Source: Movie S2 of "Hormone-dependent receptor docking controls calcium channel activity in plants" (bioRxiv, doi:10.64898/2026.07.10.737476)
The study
The authors work with roots of Arabidopsis thaliana seedlings and ask how the auxin receptor AFB1 is linked to rapid calcium entry and root growth control. They use an engineered receptor, ccvAFB1, that responds only to a synthetic auxin, cvxIAA, which the plant's own receptors cannot recognise. This lets them switch on this one receptor without the rest of the auxin response.

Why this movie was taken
It is part of the description of where the receptor is in living cells. It shows the surface of a root epidermal cell expressing ccvAFB1 fused to the fluorescent protein mVenus (yellow; brighter means more tagged receptor), with 500 nM cvxIAA. Single panel, spinning disk microscope, 100x objective. Frames are 1.5 s apart; the printed clock runs from 0.0 to 30.0 s. Imaging was done within 30 min of treatment; time 0 is probably the start of filming and not the moment cvxIAA was added, but this is not stated. Scale bar 5 µm.

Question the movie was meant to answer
How is the tagged receptor distributed at the cell surface in the presence of cvxIAA, and how does its signal behave over time?

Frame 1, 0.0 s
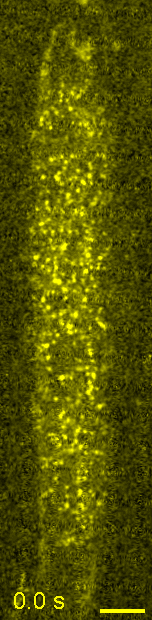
The cell is a root epidermal cell carrying an auxin receptor that can be switched on alone. AFB1 is an F-box protein of the TIR1/AFB family; other work finds it largely in the cytoplasm and shows that it is needed for the fastest auxin responses, including membrane depolarization and growth inhibition, too fast to depend on new transcription [PMC7048394, PMC11427834]. The auxin-induced calcium transient in roots requires the plasma membrane channel CNGC14 [PMC10414970], so how a soluble receptor acts on the membrane is an open question. Here cvxIAA should engage only ccvAFB1, and the mVenus tag reports where that receptor sits, not whether it is signalling.

With ligand present, ccvAFB1-mVenus is unevenly distributed at the cell surface: many small, discrete foci cover the face of this elongated cell above a weaker diffuse signal, which is probably receptor in the thin cortical cytoplasm. Foci differ in brightness, and some form larger or elongated patches, either true clusters or neighbours too close to resolve. They thin out at the cell ends, where the surface probably curves out of focus.

The foci could be membrane-associated assemblies or vesicles just beneath the membrane; their persistence and movement should help separate these. Without an untreated cell, one frame cannot show that cvxIAA created them.

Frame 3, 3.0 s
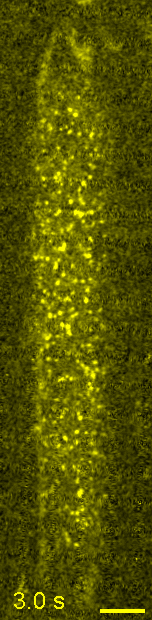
Much of the ccvAFB1 at the cell surface is held in place for at least a few seconds, while other foci change within the same interval. Midway along the cell, several bright foci can be followed through all 3 s with shifts of only about half a micrometre or less, and one large patch keeps its place while changing shape. Freely diffusing receptor would spread out far faster, so these foci are probably tethered assemblies, at the membrane or on slow structures just beneath it. No focus makes a clear long run of the kind expected for vesicles carried by cytoplasmic streaming, although 1.5 s sampling could miss fast ones.

Nearby, an elongated patch at the cell flank fades and a paired patch shrinks, which could mean receptor leaving, assemblies separating or foci moving out of the focal plane. Foci look somewhat sparser toward one end, where a small focus change or bleaching could mimic receptor loss.

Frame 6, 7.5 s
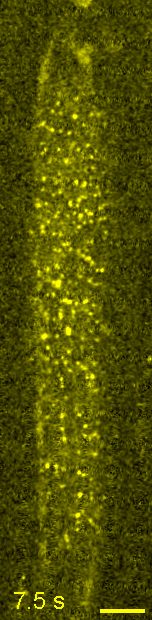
The receptor pool at this surface behaves as a mix: some ccvAFB1 assemblies stay anchored while neighbours dissolve, leave or appear within one or two frames. Midway along the cell, one bright focus holds its position to within a few tenths of a micrometre for the full 4.5 s, and a patch about 4 µm away, nearer the opposite flank, stays put while growing larger. A large patch farther toward the upper end, about 3 µm from the persistent focus, shrinks to a smaller remnant by 4.5 s and fades further by 6.0 s. Because such opposite fates occur within a few micrometres, whole-field focus drift or bleaching cannot easily explain them; exchange with the cytoplasm, short hops or local movement in depth could.

Around the persistent focus, further foci appear from 6.0 s and form an oblique row a few micrometres long by 7.5 s. They may sit along a cortical filament or ER strand, but with foci this dense the alignment could be chance. Foci remain abundant across the surface, so there is no wholesale loss of clustered receptor.

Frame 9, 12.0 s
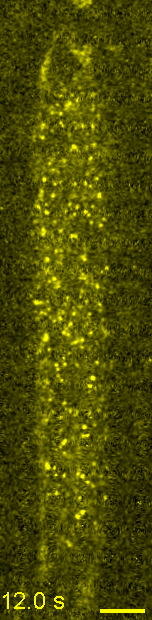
The clustered receptor pool keeps turning over while its overall pattern holds, and ccvAFB1 assemblies clearly differ in lifetime. In the half of the cell nearer the lower end, several bright foci stay within a few tenths of a micrometre through all 4.5 s; one near that end gains a distinct neighbour by 9.0 s, and this close pair then also holds. They are probably held by something fixed at the membrane or cortex. Midway along the cell, two large bright patches keep their places until about 10.5 s, then weaken and break into smaller foci by 12.0 s without visibly travelling away, which fits partial disassembly, release into the cytoplasm or a small move in depth.

Farther toward the upper end, the smaller foci turn over at about the same rate as elsewhere, so this mixture of stable and short-lived sites is a property of the whole imaged surface. The oblique row breaks up within 1.5 s, leaving mainly one compact patch, which weakens the idea of a stable filament or ER track. New or brighter foci appear alongside the losses, so bleaching alone cannot explain the change. Whether cvxIAA sets these lifetimes remains untested here.

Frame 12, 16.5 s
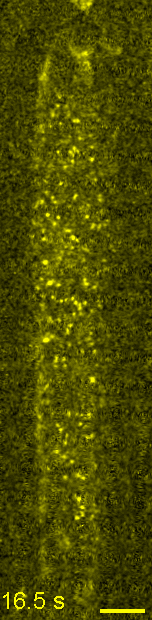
The cell keeps a few ccvAFB1 assemblies anchored while rebuilding others near them. The flank focus midway along the cell, one below it and the close pair near the lower end all hold position to within a few tenths of a micrometre. The lower flank focus can be followed back to 3.0 s, and another focus just above the pair back to the start, so some anchoring sites last well over 10 s. Between the two flank foci, faint signals at 12.0 s sharpen into a compact trio and a neighbouring pair by 13.5–15.0 s, then partly dim. This rise and fall nearly in place fits local recruitment and release, or small moves in depth, better than long-range transport.

A new oblique row of small foci appears by 15.0 s, keeps its spacing and gains neighbours by 16.5 s; a shared cortical support is possible, but foci this dense form such rows by chance. Foci become sparser over the whole surface. Toward the lower end, the signal on the cell face falls by nearly a fifth while the flank signal stays level, so a slight focus shift probably contributes to the apparent receptor loss there.

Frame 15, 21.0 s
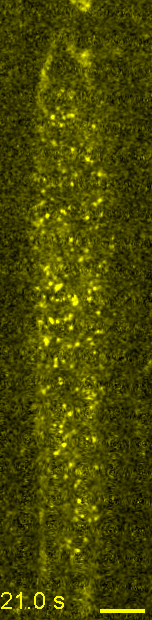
The cell is building up ccvAFB1 at some surface sites while emptying others, against a general rise in surface signal after 18.0 s. Countable foci are fewest at 18.0 s and about a third more numerous by 21.0 s. Toward the lower end, the signal on the cell face also strengthens between 18.0 and 19.5 s as the flank weakens, so a return of the surface into focus probably accounts for part of this gain; bleaching could not produce it.

Some changes are clearly local. Midway along the cell, a weaker neighbour of a bright focus already brightens by 18.0 s, then enlarges into an elongated patch by 21.0 s, while both stay within about 0.3 µm. Below them, a pair becomes distinct at 18.0 s, strengthens and holds position. Such growth in place fits local recruitment or merging of unresolved neighbours better than arrival of a travelling vesicle.

The lower flank focus lasts throughout, whereas the upper one has largely faded by 18.0 s, so anchoring lasts only for a time. Several positions in the row noted earlier persist or return by 21.0 s, and one already occupied site enlarges into a patch, which shows stable individual sites but not a shared filament. Near the lower end, one member of the close pair weakens after 19.5 s, and a new focus appears beyond them at 19.5 s and stays.

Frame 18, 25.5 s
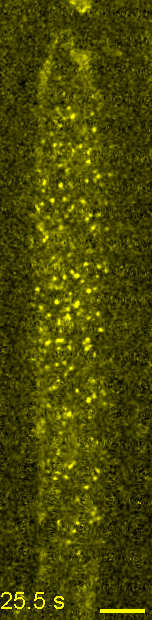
The cell keeps receptor turning over within a partly stable set of surface sites, and several sites gain ccvAFB1 over two or more frames. Midway along the cell, two faint signals at 21.0 s brighten to compact foci by 24.0 s while staying within about 0.3 µm. Toward the upper end, a group of four becomes prominent at 24.0 s and keeps its arrangement at 25.5 s; at least two of its positions were already faintly occupied. This favours recruitment to existing sites over arrival of ready-made vesicles, although small depth changes could look the same.

Losses can be gradual or abrupt. A large elongated patch breaks into weaker foci by 22.5 s and fades further through 25.5 s. The strengthened pair merges at 22.5 s, and one member is then gone at 24.0 s while the other partly remains. The enlarged patch between them persists, and the lower flank focus changes shape and weakens, so even long-lived assemblies change size. Near the lower end, a bright focus that has kept its place since the start of filming is still clear at 22.5 s and almost absent at 24.0 s, while another farther up holds throughout. A site can thus hold receptor for more than 20 s and then lose most of it within 1.5 s.

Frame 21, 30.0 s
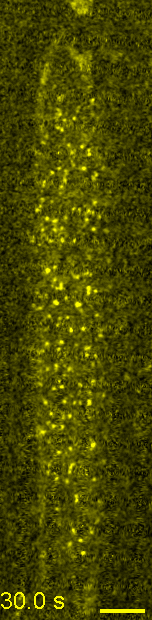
The cell can fill the same cortical sites with ccvAFB1 more than once. Midway along it, a compact patch re-forms by 27.0 s in the place where an elongated patch had faded to faint signal by 25.5 s, and it remains to 30.0 s. Nearby, a bright focus drops to about half its contrast at 27.0 s, partly recovers at 28.5 s and is bright again at 30.0 s, within about 0.1 µm of its old place. As neighbours stay bright, renewed binding at a lasting site is possible, although brief movement in depth or a chance new arrival among such dense foci could look alike.

Close by, two receptor patches persist throughout while changing shape, and one focus grows steadily over the interval. A third patch, farther up, shrinks to a small focus within 1.5 s. Near the lower end, a new focus brightens abruptly at 28.5 s and holds.

Over 30 s, receptor foci stay abundant while individual sites turn over. The pattern slides by a little under 1 µm along the cell together with the cell's own outline, so the sites are fixed relative to the cell; this favours dynamic, tethered assemblies over travelling vesicles. Whether cvxIAA creates them, or they drive calcium entry, remains untested here.

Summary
AFB1 is a largely cytoplasmic auxin receptor that, in other work, is needed for the fastest auxin responses [PMC7048394, PMC11427834], so its cell-surface pool matters. Here ccvAFB1-mVenus, with its ligand present, forms many small foci over diffuse signal at the surface of a root epidermal cell (0.0 s). Lifetimes are very mixed. Newly appearing foci typically last about 3 s, whereas a minority of sites hold receptor for 15 s or more, and one near the lower end does so from 0.0 to 22.5 s. Sites midway along the cell gain receptor in place (16.5–25.5 s), and one refills after fading (25.5–27.0 s). Positions do not spread out with time: the pattern only slides by just under 1 µm in 30 s along with the cell itself, and no focus makes a clear long run. The cell therefore probably exchanges receptor between cytoplasm and transiently anchored assemblies at the membrane or just beneath it. Detectable foci fall by roughly half from 0.0 s to a minimum at 18.0 s, partly recover by 21.0–24.0 s and remain fewer at 30.0 s than at the start. The recovery and the opposite changes on face and flank point to focus shifts in addition to possible bleaching, so net receptor loss is unproven.

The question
Partly answered. The distribution is clear: with cvxIAA, ccvAFB1 lies in discrete, unevenly bright foci across the imaged surface, from 0.0 s through 30.0 s. Its behaviour is also clear in outline: about half of the foci present at one moment still mark an occupied place 6 s later, twice what chance overlap would give, and a small excess remains after more than 20 s. Short-lived and long-lived sites lie side by side. Overall focus number falls until 18.0 s and then partly recovers, for uncertain reasons. The movie cannot show whether cvxIAA causes the foci, because there is no untreated cell or pre-treatment period, nor whether they touch the membrane or signal. It shows one cell.

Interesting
1. Receptor returns to places it had left (25.5–27.0 s). Across the movie, vacated places are reoccupied about twice as often as nearby places that were dark, but still only about one time in ten. This could mean lasting docking sites, perhaps near a channel such as CNGC14. Confidence is low to moderate, since movement in depth could mimic it. Test: faster TIRF-type imaging with a membrane marker and tagged CNGC14.

2. Foci include a short-lived majority and a minority lasting more than 15 s (for example 0.0–22.5 s near the lower end). This could reflect weak, brief docking alongside firmer assemblies. Typical dwell is much shorter than the roughly 45 s of plant clathrin-mediated endocytosis [PMC8691179], which makes coated pits a poor match for most foci. Confidence is moderate for mixed lifetimes and low for the cause; gains and losses are about equally abrupt, so there is no sign of cooperative release. Test: tracking at 50–100 ms intervals with a clathrin marker, with and without cvxIAA.

3. Foci sometimes form short oblique rows (7.5 s, 15.0–21.0 s). Cortical microtubules, actin or ER might organise them, but confidence is very low: short aligned groups are no more common than for randomly placed foci, and one row broke up within 1.5 s. Test: two-colour imaging with these markers, and oryzalin or latrunculin treatment.

